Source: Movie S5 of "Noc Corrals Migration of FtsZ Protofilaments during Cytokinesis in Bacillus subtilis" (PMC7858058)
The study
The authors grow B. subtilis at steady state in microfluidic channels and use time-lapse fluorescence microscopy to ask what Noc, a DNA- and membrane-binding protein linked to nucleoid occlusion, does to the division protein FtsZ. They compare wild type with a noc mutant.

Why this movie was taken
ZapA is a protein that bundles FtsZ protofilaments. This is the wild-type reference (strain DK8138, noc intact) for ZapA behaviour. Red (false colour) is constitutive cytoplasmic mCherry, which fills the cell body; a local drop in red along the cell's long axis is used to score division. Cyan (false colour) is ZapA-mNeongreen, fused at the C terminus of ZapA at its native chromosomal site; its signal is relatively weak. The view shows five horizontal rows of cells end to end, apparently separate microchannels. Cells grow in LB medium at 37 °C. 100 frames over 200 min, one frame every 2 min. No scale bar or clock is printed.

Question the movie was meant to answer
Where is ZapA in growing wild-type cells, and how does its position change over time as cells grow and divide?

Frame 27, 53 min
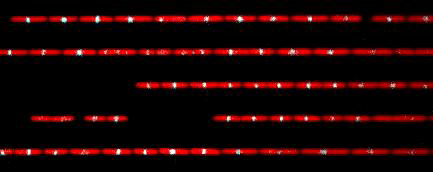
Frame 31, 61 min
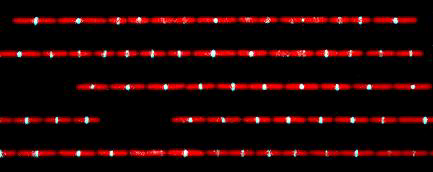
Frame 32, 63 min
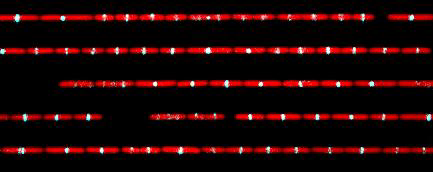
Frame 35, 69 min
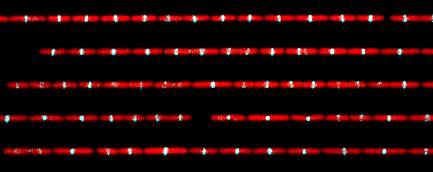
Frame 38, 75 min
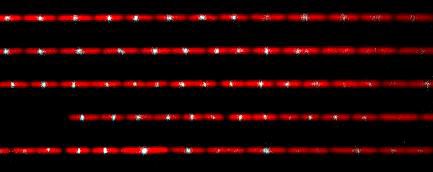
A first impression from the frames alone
A wild-type cell stays long, has brighter mCherry and a brighter ring, hands over late, then lacks a compact midcell ring. Seen: this cell keeps an unusually bright central ZapA ring while its neighbours cycle. By about 67 to 101 min its mCherry also looks brighter than adjacent cells. After 85 min the central focus is replaced by two signals, one at a cell end. At 101 min a long mCherry stretch without a clear gap carries almost no compact ZapA, and by 107 min the part still in view is strongly speckled. The notes record the late ring and polar band, but not the brighter mCherry or the later band-poor state. Inference: a larger ZapA pool and a stalled septum may go together in a transient division failure, even with noc intact. A wider cell, two stacked cells or a hidden septum could look similar.

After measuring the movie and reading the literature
Slow, bright cell loses its division ring
One bacterium of an otherwise normal strain grew at under half the usual rate, became wider and brighter, kept its division ring about twice as long as usual, and then lost the ring without a visible gap forming between two daughters.

The claim concerns one cell, and its decisive test cannot be run: with no membrane label, mCherry alone cannot prove whether a septum closed. Cause and fate are also untested, because the cell leaves view.

What is seen. In wild-type B. subtilis, ZapA sits in a midcell ring and is then handed to the middles of the daughters while the mCherry splits. One cell in channel 5 of Movie S5 departs from this. Born at 28 px in frame 24 with a central ring, it elongates at 0.022-0.023 per min, slowing to 0.011 by frames 43-50; the median of 2,092 windows is 0.0287. Its mCherry climbs from about 1.2 to 1.5-1.6 times its neighbours, supplying 9 of the 11 brightest cell-frames among 4,619, and it is slightly wider than any neighbour in 8 of 9 frames. Reduced dilution in a slow cell explains the brightness simply; this is inference.

Its ring lasts 42-48 min against a median of 22 min over 349 tracks, although 8 tracks are as long. The ring is bright for its length, but total ZapA per length is 1.0-1.5 times neighbours and then 0.7-0.9, so a larger ZapA pool is not supported.

From frame 36 to 43 the ring shrinks to a dot and vanishes. Two bands appear, one at the left pole, one near 0.7 of the length. The abandoned midpoint never reaches the paper's 20% mCherry drop. Applied to every ring that could be followed, the same test finds the drop at 173 of 182 sites; this cell is one of nine without it. About five of the other eight are tracker slips and three are unclear. In later work from the same group, the drop normally comes before septum closure and ring loss near closure, so the order here is unusual.

Two readings remain: abandoned division (about 0.5) and a finished septum that mCherry did not resolve (about 0.38). The right band favours a finished septum, as does the contraction to a dot; the polar left band does not.

One noc-mutant cell in Movie S6 brightened and widened similarly, then lysed. A pre-lytic state is possible, but this is one cell of another genotype. None of three screened movies repeats the full sequence.

The paper text and Figs 1-4 and 6 do not show such a cell; Fig S3 was unavailable. Long or non-dividing cells are known and were excluded from a comparable study. What is left is a well-measured single outlier, not a rule about ZapA or Noc.

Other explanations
1. Completed but unresolved septum (0.38). For: ring contracts to a dot; right band at a putative mid-daughter; daughters need not separate; a bright, wide cell scatters light into a narrow gap. Against: 173 of 182 sites pass the same test, and unsaturated rows agree; the left band is polar. Slow growth and the late hand-over would still stand.
2. SOS/YneA or prophage-related block: a possible cause inside the leading reading, untested; no marker. About 0.15.
3. Two stacked cells (0.04). Against: one 28 px newborn with one central ring followed continuously; width gain only 4-16% over neighbours.
4. Display or focus artefact (0.05). Saturation, compression and blurred frames (38, 49) exist, but same-frame neighbours are unaffected.
5. ZapA excess stalls the septum (below 0.05). Against: ZapA per length 0.7-1.5x neighbours and lowest at ring loss. The 1.3-1.5x values in frames 28-32 are the only support.

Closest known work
Nearest opened: PMC13599486 (passages), same group, membrane label in microfluidic channels. Same: mCherry dip, ring loss and septum timing; in normal cells the 20% dip precedes septum closure by about a quarter cycle and ring disassembly falls near closure. Left as new: one cell in which the ring goes and the dip is not seen, with slow growth.
PMC6813450 (opened): channel time-lapse that excludes cells extremely long at birth or not dividing; such cells are known but ring behaviour is not described.
PMC7078482 (opened): FtsZ timing in wild type and minD; long cells and persistent polar rings in the mutant, not ring loss at midcell in wild type.
PMC13396833 (opened): YneA blocks septal wall synthesis; induced, a possible mechanism only.
PMC5108771 (abstract only): Z-ring appears to disassemble after prolonged depletion of late division proteins; engineered.
PMC13729185 (abstract only): growth arrest and lysis of subpopulations in ytr mutants.

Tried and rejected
Larger ZapA pool: density near or below neighbours. Saturation hiding the septum: unsaturated rows show no dip either. Other long S5 cells checked (channel 2 frames 46-51, channel 5 frames 80-86): ordinary hand-over or normal brightness. Brightness hits in S2 viewed: long noc cells or dim-end comparisons, no match.
Against my reading: by the paper's FtsZ numbers (about 40 min persistence) a 42 min ring is ordinary, and it is long only against this movie's ZapA rings; 8 of 349 tracks are as long; three no-dip sites are unresolved. My linker favours in-focus, undivided cells, and only 182 of the ring tracks could be followed after ring loss.

